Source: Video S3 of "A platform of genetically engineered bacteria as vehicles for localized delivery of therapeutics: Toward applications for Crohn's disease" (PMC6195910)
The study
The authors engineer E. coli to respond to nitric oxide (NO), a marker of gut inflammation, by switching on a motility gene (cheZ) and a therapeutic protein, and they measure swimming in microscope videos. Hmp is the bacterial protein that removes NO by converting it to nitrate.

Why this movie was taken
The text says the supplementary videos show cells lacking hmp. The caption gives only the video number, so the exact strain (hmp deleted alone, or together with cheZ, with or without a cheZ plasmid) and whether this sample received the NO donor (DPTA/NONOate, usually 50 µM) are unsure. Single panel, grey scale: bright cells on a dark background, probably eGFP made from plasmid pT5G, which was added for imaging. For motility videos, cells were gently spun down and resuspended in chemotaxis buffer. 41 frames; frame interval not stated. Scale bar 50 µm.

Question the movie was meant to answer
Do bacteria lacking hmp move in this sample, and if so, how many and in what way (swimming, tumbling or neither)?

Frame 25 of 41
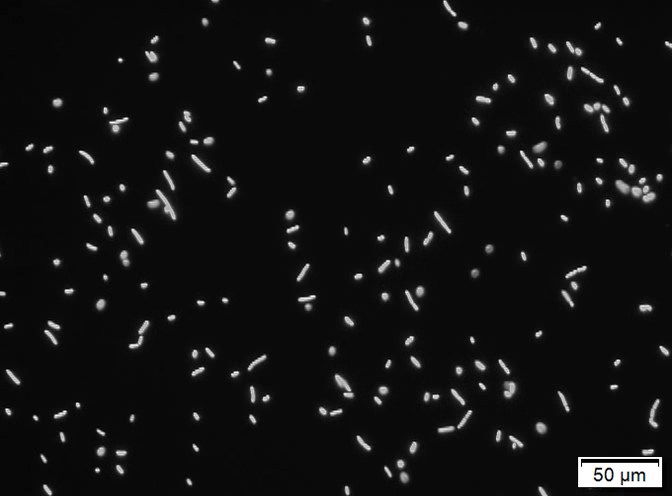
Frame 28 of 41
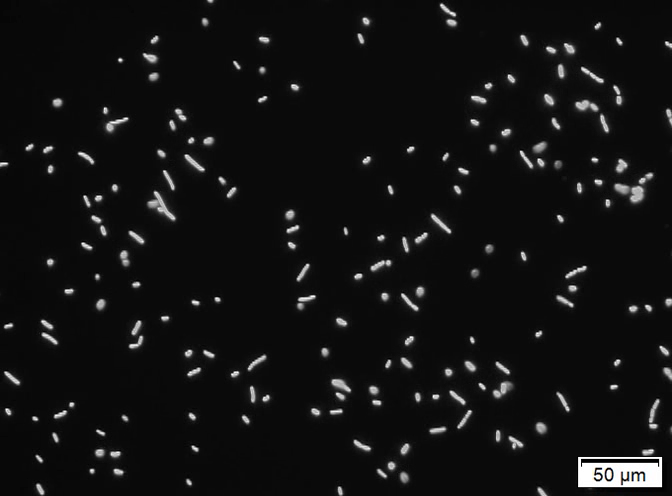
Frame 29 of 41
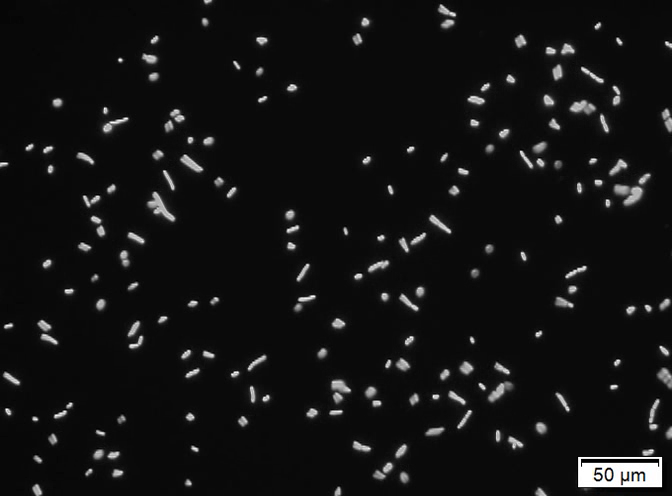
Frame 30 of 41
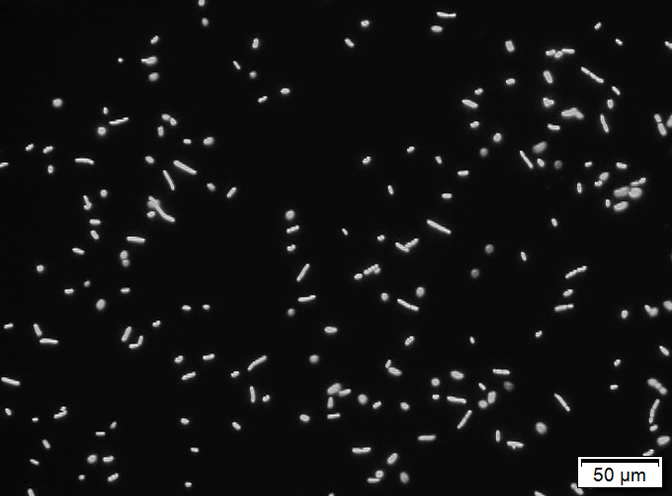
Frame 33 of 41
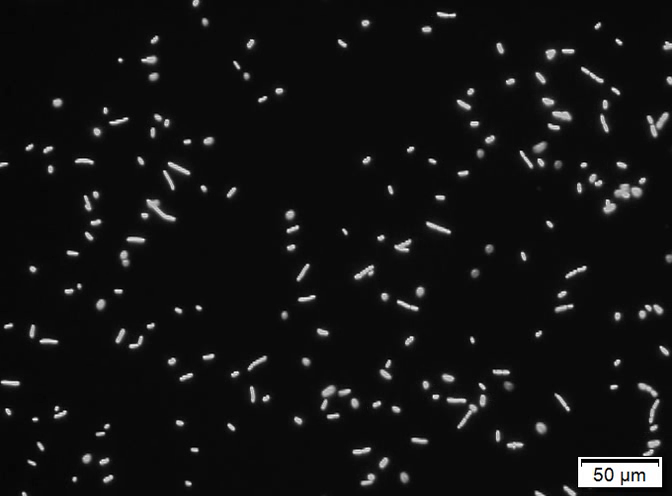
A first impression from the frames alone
Fixed round bodies do not topple in the surge that swings their neighbours, so they may not be rods standing on one pole. My notes read the stationary blurred round cells as rods attached at one pole and standing end-on. The surge tests this. Nearby rods, short and long, swing around one pole, yet these round bodies keep the same place, outline and dimness before, during and after it. An upright rod on a flexible polar tether should tilt downstream and look longer. They may be truly round cells (spheroplast-like, stressed or dying), rods held on a stiffer tether, or cells on the other glass surface and out of focus. Round, dim, wall-damaged cells would matter in a strain that may be under NO or plasmid stress.

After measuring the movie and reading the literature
Dim round bodies are probably out-of-focus stuck bacteria
Three dim round bodies do stay still while a surge of fluid swings their neighbours, but they are most likely ordinary short bacteria stuck out of focus, because an elongated cell beside one of them is just as blurred and, in another movie, 2 of 288 moving cells changed from sharp to a similar dim, round, stationary form.

The test that would settle this, refocusing through the bodies with a viability stain, cannot be run on these movies. What follows is the best reading without it.

The observation is correct for 3 of 3 bodies. Around frames 28-31 a surge of fluid swings pivoting rods and carries loose ones left, while these bodies stay within about 0.05 pixel and do not lengthen. A flexible, pole-tethered rod in focus is unlikely.

Staying still does not make them truly round cells. Of 167 objects, 59 do not move in the surge, and 29 of those are elongated rods. Stillness reports firm attachment, not shape.

Their size points to blur. They measure about 7.5 by 8 pixels, whereas sharp rods are 4-4.5 pixels wide; one plainly elongated fixed cell beside body C has the same 7.5-pixel width. Blurring 18 sharp short cells to that width gives bodies this round in 9 of 18. If the display is compressed the figure drops to 0-1 of 18, and the cells would need to be very short or standing on end.

Video S2 shows that cells can change between the two looks. Of 288 moving tracks, 9 show both and 2 end as dim, round, near-stationary bodies. These two are not identical to the bodies in S3: they are smaller by the same measure and jitter by 0.6-0.8 pixel, against at most 0.06. In S3 none of 113 moving tracks makes the change. So S2 shows that the look can arise in normal cells, not that it did here.

The best reading is ordinary short cells stuck out of focus (about 80%), flat or end-on; which surface they are on is inferred. Truly round cells remain possible (about 12%). By the automated rule, fixed dim round bodies number 5 in S1, 5 in S3 and none in S2 or S4. The first two movies are the non-motile ones, so a link to stress is not excluded, but more settled cells would give the same counts.

In the parts of the paper examined, including Figs 1-3 and S1, only motility and CheZ levels are reported. The nearest opened paper, PMC13748617, already reads round-looking E. coli on glass as vertical rods. Little is left as new.

One side point: the supplement calls S1 and S3 uninduced and says NO stops motility, yet swimmers appear in S2 and S4 rather than S1 and S3. The labels may be swapped, so the NO status of this movie is best treated as unknown.

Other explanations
(a) Upright rod on a flexible polar tether, in focus: about 3%. 0 of 3 tilt, shift or lengthen.
(b) Upright rod held rigidly, out of focus: included in the 80%. The near-round outline favours it if the display is compressed; the surge cannot separate it from a flat, very short rod.
(c) Truly round, spheroplast-like or dying cell: about 12%. For: 3 of 3 nearly round, firm, and no S3 cell was seen to change shape. Against: same width as an elongated neighbour, and within the range of blurred normal cells when the display is linear. Not excluded without a z-stack or stain.
(d) Dirt or compression artefact: about 3%. Blocky compression is visible in frame 1, but the bodies last all 41 frames.
(e) NO-induced rounding: not testable, because the NO status of S3 is uncertain. Fixed bodies by the automated rule are 5 and 5 in the two non-motile movies and 0 and 0 in the two motile ones, which fits this rival but also fits more cells being stuck or settled; the counts are too small to decide.

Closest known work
Nearest, PMC13748617 (opened): E. coli on glutaraldehyde glass; apparently round cells are read as vertically standing rods, and cases dislodged by the AFM tip proved to be rods. Same: fixed rods can look round on glass. Differs: deliberate covalent attachment, bright field and AFM, no flow surge. Left as new here: only that stillness in a flow surge does not tell cell shape, which is a caution rather than a finding.
PMC3104330 (opened): wide-field high-NA imaging records layers outside a thin focal slice with a blurred PSF. Same principle; not bacteria on glass.
PMC11263347 (opened): attached E. coli under flow; dividers move more at the new pole, non-dividers are held at both poles and barely move. Same: mobile and immobile attached cells side by side. Differs: no dim round bodies.
PMC4630642 and PMC4256016: abstracts only.

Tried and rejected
Surge as a test of shape: rejected, 59 of 167 objects including 29 elongated rods also stay put.
Integrated brightness as a size test: not used, sharp cells look display-saturated.
Claim in my first draft that an S2 swimmer becomes exactly this object: withdrawn after the same-measure comparison.
Blur test under gamma 1, 1.5, 2: depends on the display curve, cannot decide flat versus end-on.
Peak-width correlation: weak.
Simple nearest-neighbour steps are affected by drift; the corrected version is in a check. The first census crashed part-way and was redone.

